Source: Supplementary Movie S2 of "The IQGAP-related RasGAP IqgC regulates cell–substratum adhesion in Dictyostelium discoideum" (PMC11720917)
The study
The authors ask whether and how IqgC, an IQGAP-related protein with RasGAP activity, takes part in attachment of Dictyostelium amoebae to the surface beneath them, using mutants, detachment and migration assays, microscopy and biochemistry.

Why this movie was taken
To compare IqgC with a known marker at the underside of the cell. Vegetative wild-type (AX2) cells coexpress YFP-IqgC and mRFP-PaxB (paxillin B, a marker of adhesion complexes) and migrate randomly on glass. TIRF microscopy, penetration depth set to 100 nm, shows only the region next to the glass. Two panels show the same field: left green, presumably YFP-IqgC; right magenta, presumably mRFP-PaxB (panels not labelled). One frame per second; printed clock (min:s) runs from 00:00 to 05:19. Scale bar 10 µm.

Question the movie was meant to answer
Where are the two proteins at the ventral surface of a migrating cell, and how do their distributions compare over time?

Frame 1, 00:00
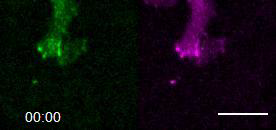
A Dictyostelium amoeba crawls by pushing out actin-driven pseudopods, gripping the surface through small transient adhesion foci, and releasing them as it moves on. It lacks classical integrins; in other work, integrin-like Sib proteins, talin and paxillin B contribute to its attachment. IqgC, known as a RasGAP that limits Ras signalling, may also act at these sites. The movie asks whether IqgC joins PaxB there, and whether the two come and go together. TIRF shows only proteins within roughly 100 nm of the glass, so dim regions may be lifted cortex as well as protein-poor membrane.

The cell is now attached along a narrow strip that ends in a broader region, where IqgC and PaxB (presumed panel assignment) are both concentrated in the same few foci and a short streak, above a diffuse pool. These are probably adhesion sites. A fainter lobe beside them is probably a thin protrusion only beginning to contact the glass. An isolated spot containing both proteins could be a filopodial contact or material left behind. A neighbour at the field edge shows PaxB but little IqgC, which argues against simple bleed-through from PaxB into the IqgC channel. One frame cannot reveal migration direction or focus lifetime.

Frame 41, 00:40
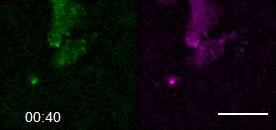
The cell is releasing its grip at the broad end of the strip. IqgC and PaxB leave the original contacts together within this sampling: the streak fades within about 13 s, while the outermost focus holds its place on the glass until about 20 s and is gone by 27 s. The attached edge then narrows and withdraws by roughly 2 µm, with small IqgC-rich puncta and weaker PaxB accumulation along it. This fits adhesion disassembly during local retraction, although membrane lifting out of the TIRF layer would also dim both proteins; which process comes first is unresolved.

The fainter lobe persists without becoming a strong contact, now separated from the strip by a dark notch, and sends out a thin process. My reading of it as a nascent protrusion remains unproven. Ahead of it, a PaxB focus appears by about 00:08 some 4 µm out on the glass, with a weaker one beside it. It peaks near 00:16 and keeps its place, yet IqgC stays close to background there. Either some foci form without IqgC, or this spot belongs to a neighbour that carries little of it.

The isolated spot first dims, then becomes brighter in both proteins without moving, which makes inert residue less likely. Probably a filopodium or overlying cell part is strengthening its contact there.

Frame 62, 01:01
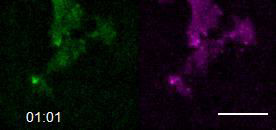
The cell has switched from local retraction to spreading, and is laying new membrane onto the glass at several places. The thin process from the faint lobe widens at its tip from about 00:44 into a patch roughly 4 µm across, most of it in place by 00:54. That supports the protrusion reading, although descent of an already extended pseudopod would look the same. IqgC and PaxB fill the patch mostly diffusely, so contact here probably precedes any assembly of strong foci.

The isolated focus stays fixed while a faint sheet spreads about 3–4 µm from it, and the lobe advances about 2 µm toward it. It is therefore probably an anchored part of this same cell, around which more membrane is settling. PaxB there has levelled off since about 00:40, whereas IqgC climbs by roughly another third, so IqgC is still loading onto an adhesion that already holds its PaxB.

At the strip's end, withdrawal has largely stopped. The scattered IqgC puncta give way to one compact focus, where PaxB also brightens from about 00:54, consistent with a renewed adhesion holding this edge.

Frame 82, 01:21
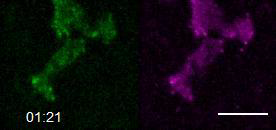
The cell is consolidating its new contact area while giving up the old anchor at the strip's end. The sheet beside the once-isolated focus fills in and lengthens by about 1 µm, mostly before 01:11. Meanwhile the lobe closes the remaining gap, joining the two into a nearly continuous ventral contact between about 01:03 and 01:10, with IqgC filling the junction a few seconds after PaxB. This strengthens the view that the focus belongs to this cell, though it could still reflect overlying membrane settling onto the glass.

The original focus stays in place and reaches its brightest IqgC at about 01:04–01:10, then dims modestly in both proteins as IqgC spreads along the sheet. Small IqgC puncta appear there, including one at the far tip, where PaxB is also enriched; these are probably young adhesions sharing the load.

At the strip's end, the renewed focus shrinks and dims in both proteins from about 01:11, and the edge withdraws roughly 1.5 µm. Loss of grip and retraction again coincide, fitting a short-lived adhesion, although lifting remains possible. PaxB-only specks persist beside the side patch, so the overlap is incomplete.

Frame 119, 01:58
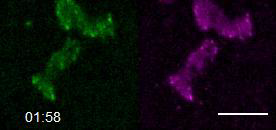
The ventral contact is splitting into two territories, each consolidating separately. Between the strip and side patch, IqgC and PaxB fill the formerly faint area, mostly by 01:46–01:52, making one broad curved contact. Meanwhile, the strip's old end and the facing lobe edge draw back by roughly 1–1.5 µm. A narrow, PaxB-dotted link between them thins, and by 01:58 a dark gap separates them. PaxB puncta now stand out along the lobe's rim, probably small adhesions resisting its retraction.

Within the lower sheet, the original focus stays fixed but dims in both proteins. At the far tip PaxB rises from about 01:38, while IqgC stays low until about 01:47 and then follows, roughly 10 s behind. Grip is probably shifting toward this younger adhesion, and here PaxB clearly leads.

On bare glass beside the strip, a round IqgC spot about 1 µm across appears by 01:53 with only faint PaxB, drifting as it brightens. Because it moves, it is probably not an adhesion; IqgC is known on macropinosomes (PMC10806400), so a vesicle near a neighbour's ventral membrane is one guess.

The continuity at 01:21 was transient, so it is weak evidence for a single cell. One cell arching its middle above the TIRF layer, two neighbours parting, or daughters of a division would all fit.

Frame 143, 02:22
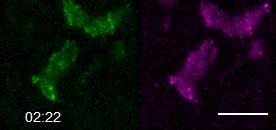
The upper territory is now behaving like a migrating cell, withdrawing one flank while reaching out at the opposite side. The strip's outer edge draws in by roughly 1–1.5 µm, and the PaxB focus at its end, still distinct at 02:06, fades over the next 8 s or so. On the far side, new contacts form within seconds: specks at 02:10 become an isolated patch about 2–3 µm across by 02:14, and a process reaches several micrometres beyond the side patch. A detached patch is best explained by a pseudopod touching down ahead of the main contact.

PaxB forms a compact focus at the process tip, whereas IqgC there is only faint and diffuse. PaxB probably concentrates first, as at the lower sheet's far tip, or IqgC is not needed at every focus.

The lower territory barely moves: PaxB fills its interior gaps, and both end anchors persist. Its far tip becomes the stronger of the two in IqgC, which peaks at about 02:05–02:08 just as PaxB there levels off. This independent behaviour favours two cells, without proving it.

The drifting IqgC spot beside the strip fades by about 02:11, and a faint PaxB patch grows in its place, probably a neighbour's membrane settling there.

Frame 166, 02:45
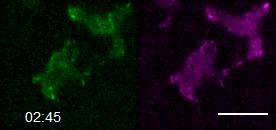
The cell system is joining its advance contacts together while building a chain of small adhesions between the territories. The detached patch stays in place and the main upper contact bridges to it by 02:37–02:41, supporting the idea of a pseudopod that touched down ahead. At the process tip a weaker IqgC spot joins the PaxB focus by about 02:30, some 10 s or more after it. On the opposite flank, the strip narrows and draws in by about 1 µm, and by 02:45 its end gathers both proteins into a compact focus, probably a trailing anchor under tension.

Between patch and lower territory, foci appear and stay fixed for over 10 s. In the middle one, PaxB clearly exceeds IqgC and leads it by a few seconds. Beside the lower territory the order reverses: IqgC was already faintly there by 02:20, before clear PaxB at about 02:26. PaxB therefore does not always come first, although weak signals limit the timing. From about 02:37 the lower territory spreads some 3 µm toward these foci, more clearly in IqgC.

The lower territory's original focus dims from about 02:25, and by 02:41 a contact roughly 0.8 µm further in outshines it, so grip is passing inward.

This chain could mark the edge of one arched cell, which weakens my two-cell reading, but filopodia between neighbours would also fit.

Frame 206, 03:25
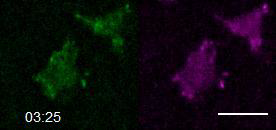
The upper territory is giving up two of its outlying grips and gathering into a compact contact, while its far process tip stays anchored by a persistent PaxB focus. At the strip's end, the trailing anchor holds its place until about 03:12 as the strip behind it thins, consistent with tension on an adhesion. PaxB is then largely lost by 03:18, whereas a smaller IqgC spot remains at the tapered, slightly withdrawn tip at 03:25. IqgC may therefore outlast PaxB during release, although unequal brightness could exaggerate the difference. Behind this tip a second IqgC-rich focus brightens within the main contact. The touched-down patch also fails to advance: PaxB puncta along its rim disappear by about 03:12, and its edge retreats by about 1.5 µm.

The chain breaks as its middle focus fades by about 02:58, again favouring two cells. Two foci beside the lower territory remain fixed; the nearer one gains IqgC by 03:12–03:18, before PaxB brightens at 03:25. They are probably strengthening filopodial contacts, although the territory's spread toward them has stalled.

On the opposite side, the lower territory's original focus fades in place and is nearly gone by 03:25. The contact about 0.8 µm further in persists, so one anchor has replaced another rather than slid.

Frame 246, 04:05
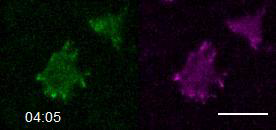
The lower territory is spreading and reinforcing its grip while the upper one lets go of its outlying anchors. Below, new membrane fills the gap to the two flanking foci, reaching the nearer one by about 03:52, while both foci hold their place on the glass. The stall I noted at 03:25 was therefore only a pause, and these foci are probably this cell's own filopodial contacts, later joined by the advancing ventral membrane.

Along the lower rim, IqgC gathers into a compact focus by about 03:45 and a second is distinct beside it by 04:05, as the contact widens there. PaxB brightens at the same two sites but stands out less from its diffuse pool. At the anchor opposite the flanking foci, both proteins are enriched by 04:05, PaxB the more strongly. Composition thus seems to vary between adhesions within one cell.

Above, the last IqgC spot at the strip's end disappears by about 03:38 and the edge draws in by roughly 2 µm. The IqgC-rich focus behind it stays put and becomes the new rear grip, about twice as bright as IqgC in the rest of this contact, while PaxB there declines slightly. The long-lived process-tip focus fades in both proteins, mostly by 04:05, probably through disassembly, though lifting remains possible.

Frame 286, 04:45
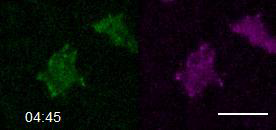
The upper cell is committing to a new front while the lower one retracts around its anchors. A pseudopod probably touches down ahead of the upper contact: faint PaxB at 04:05 becomes a separate patch by 04:12, which is bridged to the main contact by 04:25. PaxB and weaker IqgC fill it diffusely, again suggesting contact precedes strong foci, although a neighbour entering from the field edge is possible. The old process disappears by about 04:32, and the rear grip at the opposite tip, IqgC-enriched until about 04:30, then dims and draws in by roughly 1 µm. This polarised movement away from the lower territory strengthens the two-cell reading.

Below, one of the two IqgC rim foci is lost by about 04:18–04:22 and the rim there withdraws roughly 2 µm, so the spreading has reversed. The edge becomes concave between fixed side anchors, consistent with cortical tension. The outer flanking focus fades and the nearer one persists. At the opposite anchor, PaxB stays compact while IqgC weakens somewhat more, so IqgC does not always outlast PaxB, as I suggested at 03:25.

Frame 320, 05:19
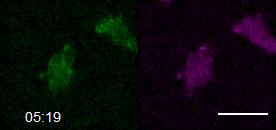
The lower cell is letting go of its flanking anchor and pulling that side in, while the opposite anchor weakens but still holds. At the flanking focus IqgC has nearly gone by 04:56, whereas PaxB puncta remain until about 05:02. The side arm then withdraws by roughly 2 µm, mostly by 05:13, leaving a rounded edge. Because PaxB still marked the site near the glass, lifting alone poorly explains the earlier IqgC loss; adhesion disassembly followed by cortical contraction is more likely, though weak signal limits the timing. The remaining IqgC rim focus also dims, and that end draws in slightly. The opposite anchor creeps inward by about 0.5 µm, mostly by 05:04, and loses about half its PaxB and a smaller share of its IqgC. It then keeps its place while its connection to the cell thins to a narrow stalk, probably under tension.

The upper cell's rear tip creeps in by under 1 µm and regains a compact grip, IqgC-enriched by about 05:02–05:08, with a clear PaxB focus by 05:13. Across the movie, IqgC and PaxB thus share many transient foci. PaxB led at several new ones, but neither protein always arrives or leaves first.

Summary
Dictyostelium grips glass through small, transient adhesion foci and moves by making and breaking them as its cortex spreads and contracts. At 00:00 IqgC and PaxB share foci at the strip's end; these are lost by about 00:27, and the edge withdraws. New membrane settles beside the strip (00:44–00:54) and around an isolated focus that already carried both proteins, joining it by about 01:10. This nearly continuous contact parts by 01:58, and the two territories then behave independently to the end, probably as two cells. Caution is needed: in the companion movie of a cell expressing IqgC alone, contacts part for about a minute and then rejoin. The upper cell drops its trailing anchors (03:12–03:38) and advances through patches that touch down separately (02:14, 04:12). The lower one spreads to flanking foci by 04:05, then retracts and rounds by 05:19.

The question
The movie answers the question partly. If the panels are as presumed, both proteins occupy the ventral surface as a diffuse pool plus small foci, mostly at edges and tips, and their fine patterns match closely (pixel correlation about 0.7, lost when one image is shifted by about 1 µm). The overlap is incomplete: a PaxB focus ahead of the lobe (00:08–00:46) has almost no IqgC, PaxB dominates the process tip at 02:22, and IqgC stands out more in the lower rim foci at 04:05.

Foci last from seconds to over a minute. PaxB leads by about 10 s at the lower sheet's far tip (01:38–02:05) and by a few seconds in the middle of the chain; IqgC appears first at the flanking foci (02:20). Averaged over the contact, changes in IqgC trail those in PaxB by about 1 s at most. Published averages put IqgC about 4 s after PaxB and report no IqgC foci without PaxB (PMC12871552). This movie supports IqgC at PaxB-containing adhesions, but cannot show binding, function or a requirement for attachment. Few cells, weak signals, membrane lifting and bleaching limit the timing.

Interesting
1. Adhesions within one cell may differ in composition: at 04:05 rim foci favour IqgC and the side anchor is PaxB-rich. This could reflect different ages, tension or Ras activity. Confidence is moderate; test with swapped fluorophores, ratio imaging against a membrane marker, and a Ras-activity reporter.

2. Small foci may scout sites for spreading. The isolated focus at 00:00 and the flanking foci from 02:20 preceded the sheets that joined them. The order is clear, but guidance and a filopodial origin are guesses. Image whole cells alongside TIRF, and compare myosin VII mutants, which lack filopodia and adhere less (PMC8352590).

3. An anchor can be handed inward in steps. The lower cell's first anchor fades in place (02:25–03:25) while a contact about 0.8 µm further in takes over; this second one then creeps inward, about 0.5 µm of it after 04:45, and ends on a narrow stalk. Replacement is fairly certain for the first step; the later creep could be slipping under load or reassembly. Photoactivated PaxB with traction-force imaging could distinguish them.

